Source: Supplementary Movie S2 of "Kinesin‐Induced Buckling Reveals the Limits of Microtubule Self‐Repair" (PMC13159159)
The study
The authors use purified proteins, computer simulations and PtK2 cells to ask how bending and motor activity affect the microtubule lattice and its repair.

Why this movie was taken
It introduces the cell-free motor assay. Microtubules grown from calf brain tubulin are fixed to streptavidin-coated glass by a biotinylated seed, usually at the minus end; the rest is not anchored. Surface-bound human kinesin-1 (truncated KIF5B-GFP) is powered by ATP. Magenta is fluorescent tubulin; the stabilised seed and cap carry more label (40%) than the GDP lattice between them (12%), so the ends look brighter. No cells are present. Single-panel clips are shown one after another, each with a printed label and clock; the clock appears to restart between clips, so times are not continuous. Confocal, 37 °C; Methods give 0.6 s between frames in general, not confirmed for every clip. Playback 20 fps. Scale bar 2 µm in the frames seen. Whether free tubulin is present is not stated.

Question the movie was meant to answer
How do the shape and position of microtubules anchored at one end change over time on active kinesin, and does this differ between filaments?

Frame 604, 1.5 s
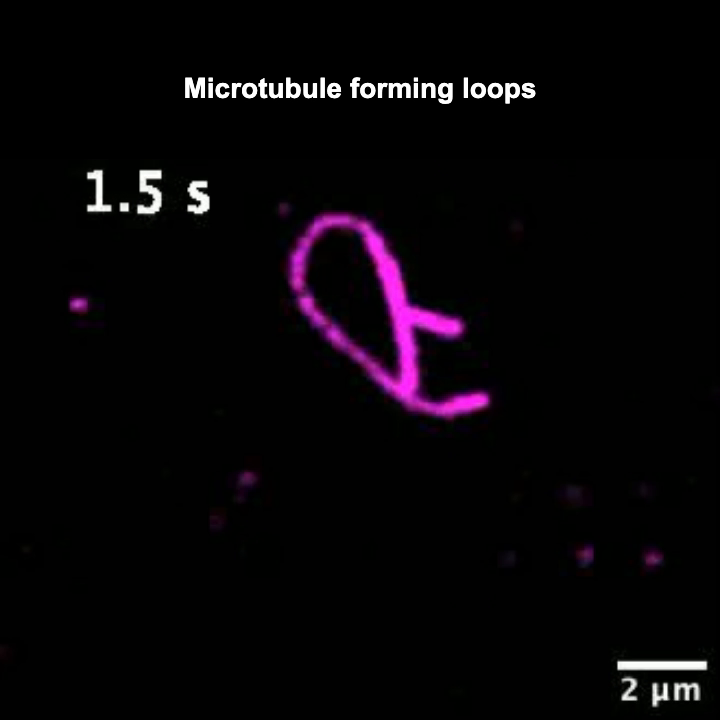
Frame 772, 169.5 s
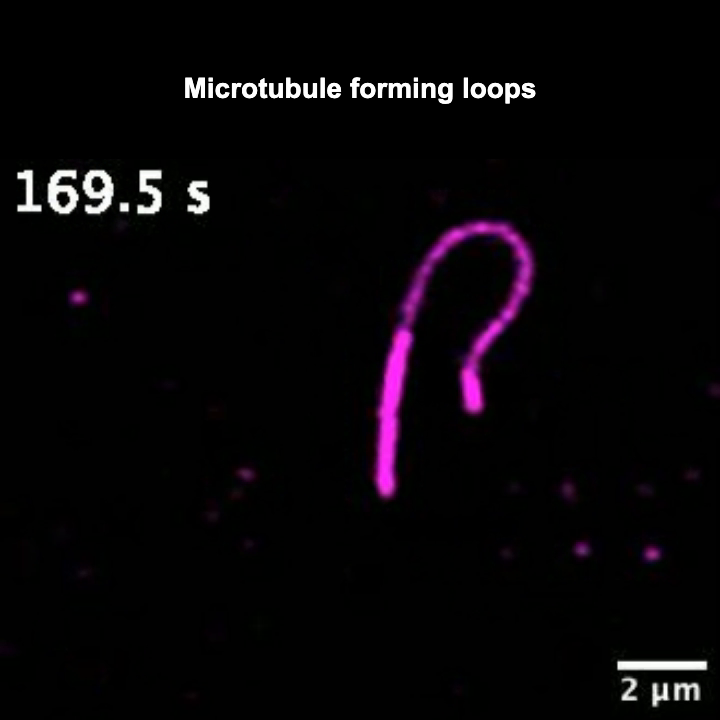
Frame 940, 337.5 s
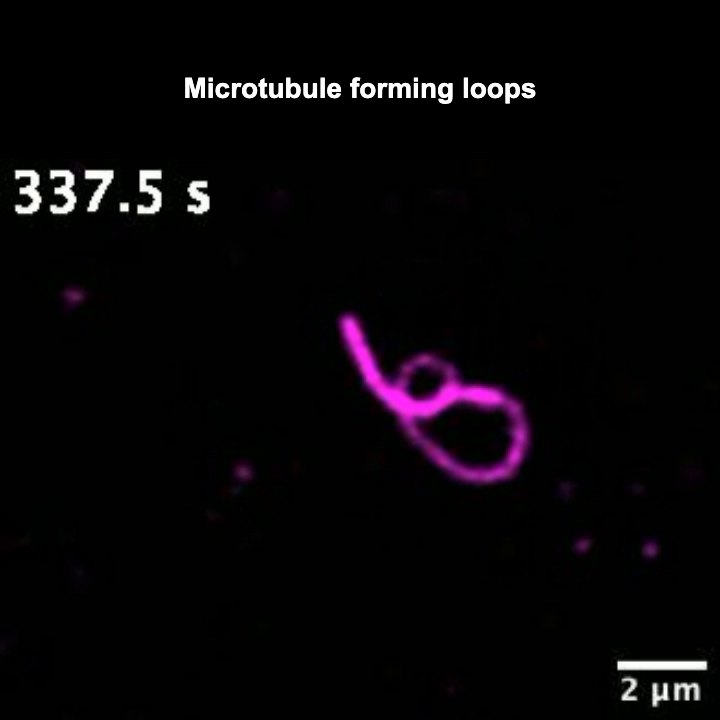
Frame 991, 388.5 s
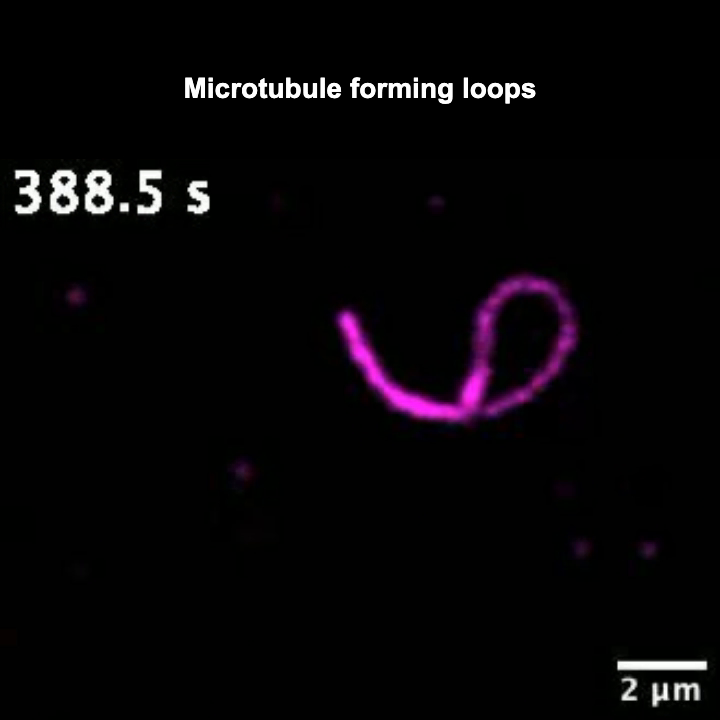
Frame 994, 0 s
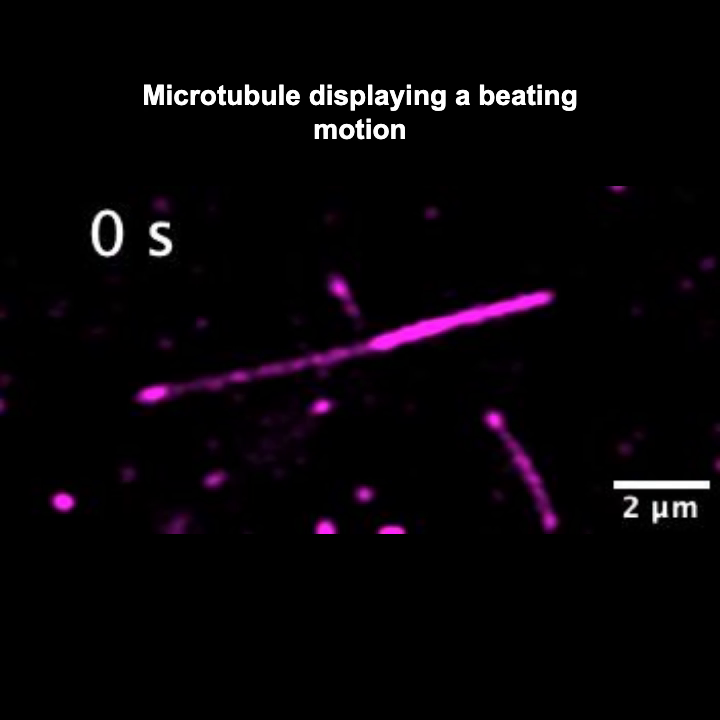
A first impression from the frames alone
Seed length may sort the behaviours: short seeds swivel through whole turns, long seeds clamp or rock. In the frames the two filaments that turn one way through more than a full turn, the looping one (about 1.75 turns) and the spiralling one (about 1.4 turns), both have short seeds of roughly 0.8-1 µm. The filaments whose bends reverse or recover have seeds of about 3 µm (travelling wave, first clip), 3-4 µm (one-sided buckler) and about 3 µm (beating neighbour in the pivoting clip). The pivoting filament also turns about a short fixed patch. By inference, a longer biotinylated seed forms more streptavidin bonds and has more length that can resist rotation, so seed length would set anchor freedom. Earlier notes named anchor freedom but not this measurable correlate. Only about six filaments are available, and seeds were identified by their immobility, so confidence is moderate to low.

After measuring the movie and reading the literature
Anchored patch, not seed length, may set swivelling
Among eight example microtubules, three of four held by a short end swivelled about a full turn or more and none of four held by a long bright end did, but one long end was held only at its tip and swung freely, so seed length is at best a rough stand-in for how much of the end is stuck down.

The tests this idea needs, seed length against anchor rotation in all filaments and size-selected seeds, cannot be run from these movies. What follows rests on eight selected filaments.

A microtubule tied down at its minus end and pushed by surface kinesin must buckle. Whether it winds round its anchor or swings back depends on whether the anchor is a hinge or a clamp. The first reader proposed that seed length decides this.

The length contrast is real: the anchored bright end is 0.42 um in the spiralling filament and 0.66 in the looping one, against 2.68, 3.11 and 3.86 um in the others. Full turns occur in 2 of 2 measured short-ended filaments and 0 of 4 long-ended ones. Two short ends judged by eye split: S6 turns, S8 does not. That gives 3 of 4 against 0 of 4, p = 0.07.

Several measurements go against the idea. The looping filament reverses, and its later turns cannot be counted. Its long end also sticks for long periods. The pivoting filament is held along 3.4 um. S7 clip 1 has a 2.0 um end and a nearly fixed anchor, yet loops, so behaviour class is not sorted. S6 rests on one ring radius; the outer ring does not confirm it.

The clearest case against the mechanism is the flagella-like filament. Its 2.7 um seed is fixed only at the tip, fans through 114 degrees and bends. Over 304 s in S13 it spans 117 degrees and nets 3. A long seed is not necessarily a long attachment.

I therefore favour the held stretch as the limit on swing: above 100 degrees in 4 of 4 point-held and 0 of 5 line-held filaments. This is partly circular, because the hold was read from the motion, and for full turns it does no better than seed length. The cause, including bond number and motors near the pin, is untested.

Seed identity is disputed too. Figure 2e marks the looping filament's long end as seed; the movie shows it roaming early while the short end stays fixed. I infer the short end is the anchored minus end.

The passages and Figures 2 and 3 that I saw do not report the relation; Figures 4-7 were not opened. The model fixes the first segment's angle. PMC12056559 already recounts that beating was attributed to a pin extended to a line, and shows motors can clamp a single pin. Only the seed-length correlate is left as new, and it is weak.

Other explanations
1. Seed length itself sets swivelling (about 20%). For: 2 of 2 measured short against 0 of 4 measured long make full turns. Against: the 2.7 um seed is mobile and point-held; S8; the looping filament reverses; p = 0.07 at best with all eight and 0.1 with the five main-movie filaments alone.
2. Chance and selection (about 20%). For: few, author-chosen clips with different intervals and durations. Against: S6, not used to form the idea, agrees, weakly.
3. Motor density or dynamic clamping near the pin as the sole cause (about 15%). For: the paper's model makes its regimes by motor density with the first segment's angle fixed; PMC12056559 gets rotation or beating from one pin. Against: visible attachment differs between clips. Not testable here.
4. Filament length. Against: 7.0 um (spiralling) and 12.2 um (looping) lie on both sides of the 10.5 um rocker.
5. Wrong seed identification. For: Fig 2e marks the LONG end of the looping filament as seed. Against: that end roams early while the short end is fixed in 130 of 130 kept frames, and buckles form beside the short end, as expected of an anchored minus end (inference). If the authors are right, measured short-seeded turners fall to one.

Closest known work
PMC12056559 (opened): Khosravanizadeh and Dmitrieff 2025, simulated filaments pinned at one end but free to turn. Same: rotation and beating regimes; it recounts that earlier experiments blamed beating on a second defect or a pinning point extended to a line (its refs 2 and 19; 19 is Bourdieu 1995, neither opened), and that theory predicts beating with a second anchor. Different: mainly actin/myosin parameters, no biotinylated seed, no seed length. Left as new: only the correlation with bright-end length in a few kinesin-driven microtubules, and a long seed held at its tip that rocks without net turning. PMC8728166 (abstract only): two clamped filaments with dynein, a different geometry.

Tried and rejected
Turns of the looping filament after frame 883: not countable. S6 outer ring: net -90 deg with steps up to 177 and 82 of 106 frames multi-peaked; it does not confirm the inner ring's +360. S7 clip 2: anchor at the image edge, seed length unknown. S13-right: anchor meets the panel edge. S8 clips 1-3: no seed distinguishable on the sheet. S3 and S13-left: same filament as clip 1. Pivoting about a short patch: rejected, held stretch 3.4 um. My earlier statement that a passing filament confused the pivot-neighbour tracker is withdrawn; the frames do not show one at the anchor. Not run: a full-data seed-length plot and size-selected seeds; neither is possible from these files.

